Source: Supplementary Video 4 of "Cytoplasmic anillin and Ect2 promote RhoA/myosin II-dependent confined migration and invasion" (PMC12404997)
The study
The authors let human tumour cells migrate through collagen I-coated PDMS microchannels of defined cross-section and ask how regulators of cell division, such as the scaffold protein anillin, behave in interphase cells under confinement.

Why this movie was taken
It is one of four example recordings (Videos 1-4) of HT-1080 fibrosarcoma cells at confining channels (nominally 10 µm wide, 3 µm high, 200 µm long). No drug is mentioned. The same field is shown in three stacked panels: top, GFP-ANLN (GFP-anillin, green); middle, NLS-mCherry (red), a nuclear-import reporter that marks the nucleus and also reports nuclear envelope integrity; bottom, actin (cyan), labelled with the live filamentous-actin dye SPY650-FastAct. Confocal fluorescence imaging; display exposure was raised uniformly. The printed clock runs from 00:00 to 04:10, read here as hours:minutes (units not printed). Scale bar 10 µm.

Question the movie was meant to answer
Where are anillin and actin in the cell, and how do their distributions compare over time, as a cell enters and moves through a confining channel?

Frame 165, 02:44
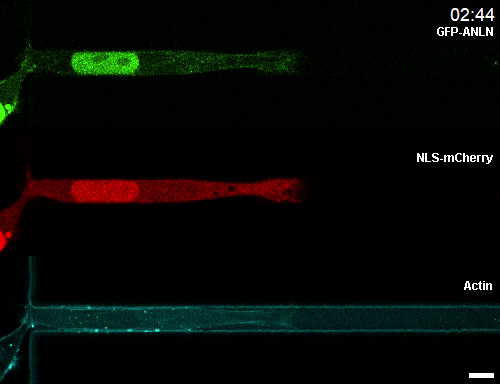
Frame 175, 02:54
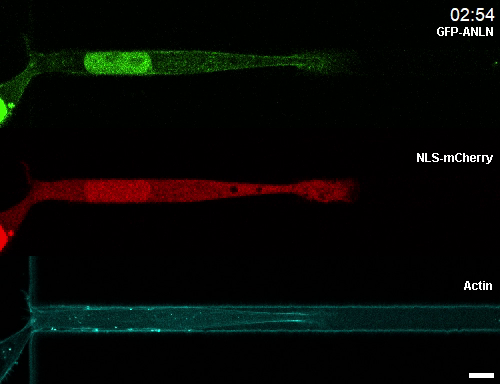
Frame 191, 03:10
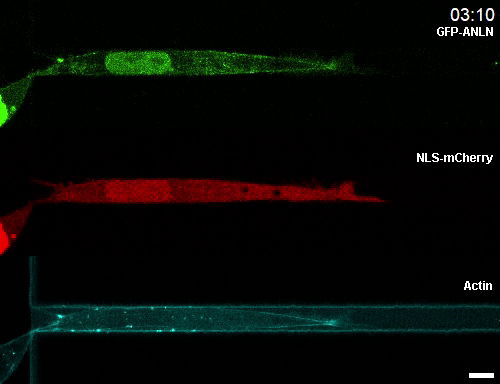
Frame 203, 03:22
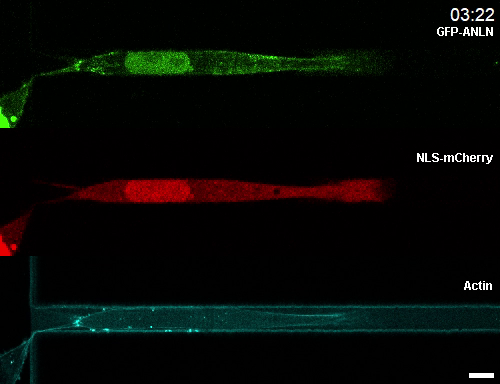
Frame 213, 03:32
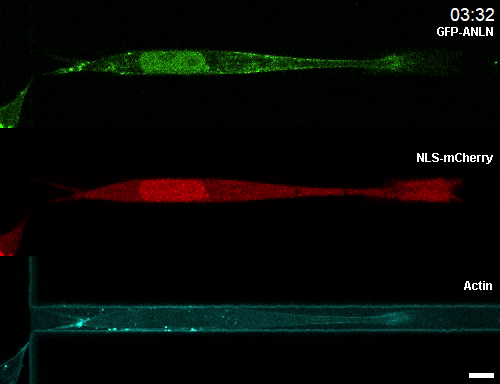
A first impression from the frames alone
Repeated leaks appear to ratchet anillin out of the nucleus: NLS-mCherry returns, anillin does not. Frames: NLS-mCherry drops in the nucleus and rises in the cytosol stepwise (about 02:40, 02:48, 02:54, 03:28, 03:38, 03:58). It re-accumulates in the nucleus after 03:16 and again by 04:06. Nuclear GFP-anillin only declines, while the cell edges and rear cap become its brightest cytoplasmic sites. Nuclear anillin stays similarly bright in the sampled frames from 01:12 to 02:36 under the same imaging, then dims once rupture signs begin, so steady bleaching alone is a poor explanation. Established: both proteins normally enter the nucleus by import. Inference: binding at the cortex retains released anillin, so each short rupture leaves a lasting change, a cellular memory of confinement.

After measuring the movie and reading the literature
Nuclear leaks shift anillin outward; already reported
In this one squeezed cancer cell a small nuclear marker leaks out and is mostly pumped back after each of four later ruptures, while the scaffold protein anillin barely returns in all but one, a pattern the authors already plotted across cells.

Said first: nothing here can test why anillin stays out, and the pattern is already in the source paper.

As this fibrosarcoma cell moves into a 3 µm high channel its nucleus leaks repeatedly. The mCherry import reporter dims in the nucleus, brightens in the cytosol, then returns. In four later repairs its nucleus-to-cytosol ratio climbs 33-43% (4 of 4). Nuclear GFP-anillin rises clearly in only 1 of those 4, by 9.6%, and falls by 3-11% in the other three (a second mask gave 2 of 4 small rises). From frame 155 to 251 nuclear anillin halves, 174 to 91, while the front edge brightens about fourfold.

Leaks and loss go together: nuclear anillin falls in 9 of 9 reporter-drop steps and is nearly level on average in recovery steps. But drop steps hold only 54% of the loss, so some anillin also leaves between them. Total GFP around the nucleus is flat over frames 155-207 while the nuclear share falls from 0.58 to 0.40, so this part is movement, not bleaching. Later frames cannot be checked because the cell leaves the field. The first leak is near 01:36, not 02:36, and the bright early plateau is partly clipping.

Other movies give one cell each. Videos 6 and 3 repeat the net outward shift, 2 of 2. Nuclear anillin rises in 9 of 12 repairs in Video 6, but its mean of +3.3% lies within random drift, and in 1 of 4 in Video 3. Diffuse GFP-Ect2 in Video 11 rises in 0 of 6, but its fall equals its steady drift. So non-return is not strict for anillin, and whether cortical capture is needed is not settled. Retention at the cortex, slow import and incomplete resealing all remain possible. The paper's delta3 mutant lacks its NLS as well as its myosin and actin sites, so it cannot decide.

Extended Data Fig. 2y,z plots the finding across cells through three ruptures and two repairs, Fig. 2l shows a cell through 14, and Extended Data Fig. 4d repeats it for Ect2. The preprint proposes that cytoplasmic retention competes with import and that cortical anillin may persist beyond individual ruptures. 'Memory' is another word for that; a lasting effect on behaviour is untested.

Verdict: observation confirmed in one cell with corrections, mechanism partly supported, no new finding. A possible difference between anillin and Ect2 re-entry has little support.

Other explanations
1. Slow re-import without cortical trapping. For: mostly diffuse GFP-Ect2 also does not return, 0 of 6 repairs, while the reporter ratio rises 23-66%. Against its weight: 1 cell, and the Ect2 change (-7.3%) equals its steady drift in random windows (-6.8%), with no rupture-locked signal (correlation -0.02, null 0.20). About 55% as a contributor; not exclusive.

2. Slow release from nuclear sites, so anillin leaks between reporter drops. For: 32% of the loss falls in neutral steps; the paper reports exit delayed by up to 20 min. About 45% as a contributor.

3. Incomplete resealing. For: reporter ratio returns only to about 2.0 against 3.0 at the start; the preprint says so. About 50% as a contributor.

4. Bleaching. Against: total GFP flat over frames 155-207. For some drift: Video 5 nuclear GFP falls 244→194 over frames 33-99, after its one leak and while the reporter ratio recovers and holds near 4.2-4.7. Below 10% as main cause to frame 207; untested after frame 219.

5. Display clipping. Real for the early plateau; near zero from frame 169.

6. Nuclear shape or focus. Segmented area is stable (1235→1197 pixels) and a fixed-size box gives the same decline direction; out-of-plane thickness is untested. About 5%.

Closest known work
Nearest: PMC12404997 (source, opened): same reporters and rupture-repair asymmetry across cells. Then PMC10802709 (its preprint, opened): anillin re-accumulates after mitosis at ≥300 min against 0-120 min for NLS-mCherry, 'suggesting that cytoplasmic anillin retention competes with its active nuclear import'; import back 'may be delayed by their association with cytoplasmic constituents'; scaffolding 'may facilitate the cortical persistence of the anillin/Ect2 machinery beyond individual NE rupture events'. Same observation and essentially the same interpretation.

What is left: only a per-step account in one cell and a total-GFP check over 52 min, which add support and no new finding.

Not opened, search titles and openings only: PMC4962089 (repeated ruptures in lamin-deficient cells), PMC5896979 (automated rupture analysis). Irianto 2017 (DNA repair factors mislocalised) is known here only as cited in the preprint.

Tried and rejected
My earlier figure for Video 6 (10 of 12 repairs, mean +5.8%) used a nuclear mask that shrank at ruptures; a fixed-size box gives 9 of 12 and +3.3±1.5%, not distinguishable from drift in random windows, so I dropped it as evidence of re-import. The Ect2 non-return (0 of 6) survives, but is not locked to ruptures. The claim that loss is confined to ruptures was too strong (54%). 'Little repeated rupture' in Video 5 is now stated as one leak and one repair. Bleaching as main cause: rejected for frames 155-207 only. Neighbour nucleus as bleaching control: saturated and cut by the frame. Video 3 after about frame 165: nucleus not reliably segmented, excluded. First script failed on an import and was rerun.

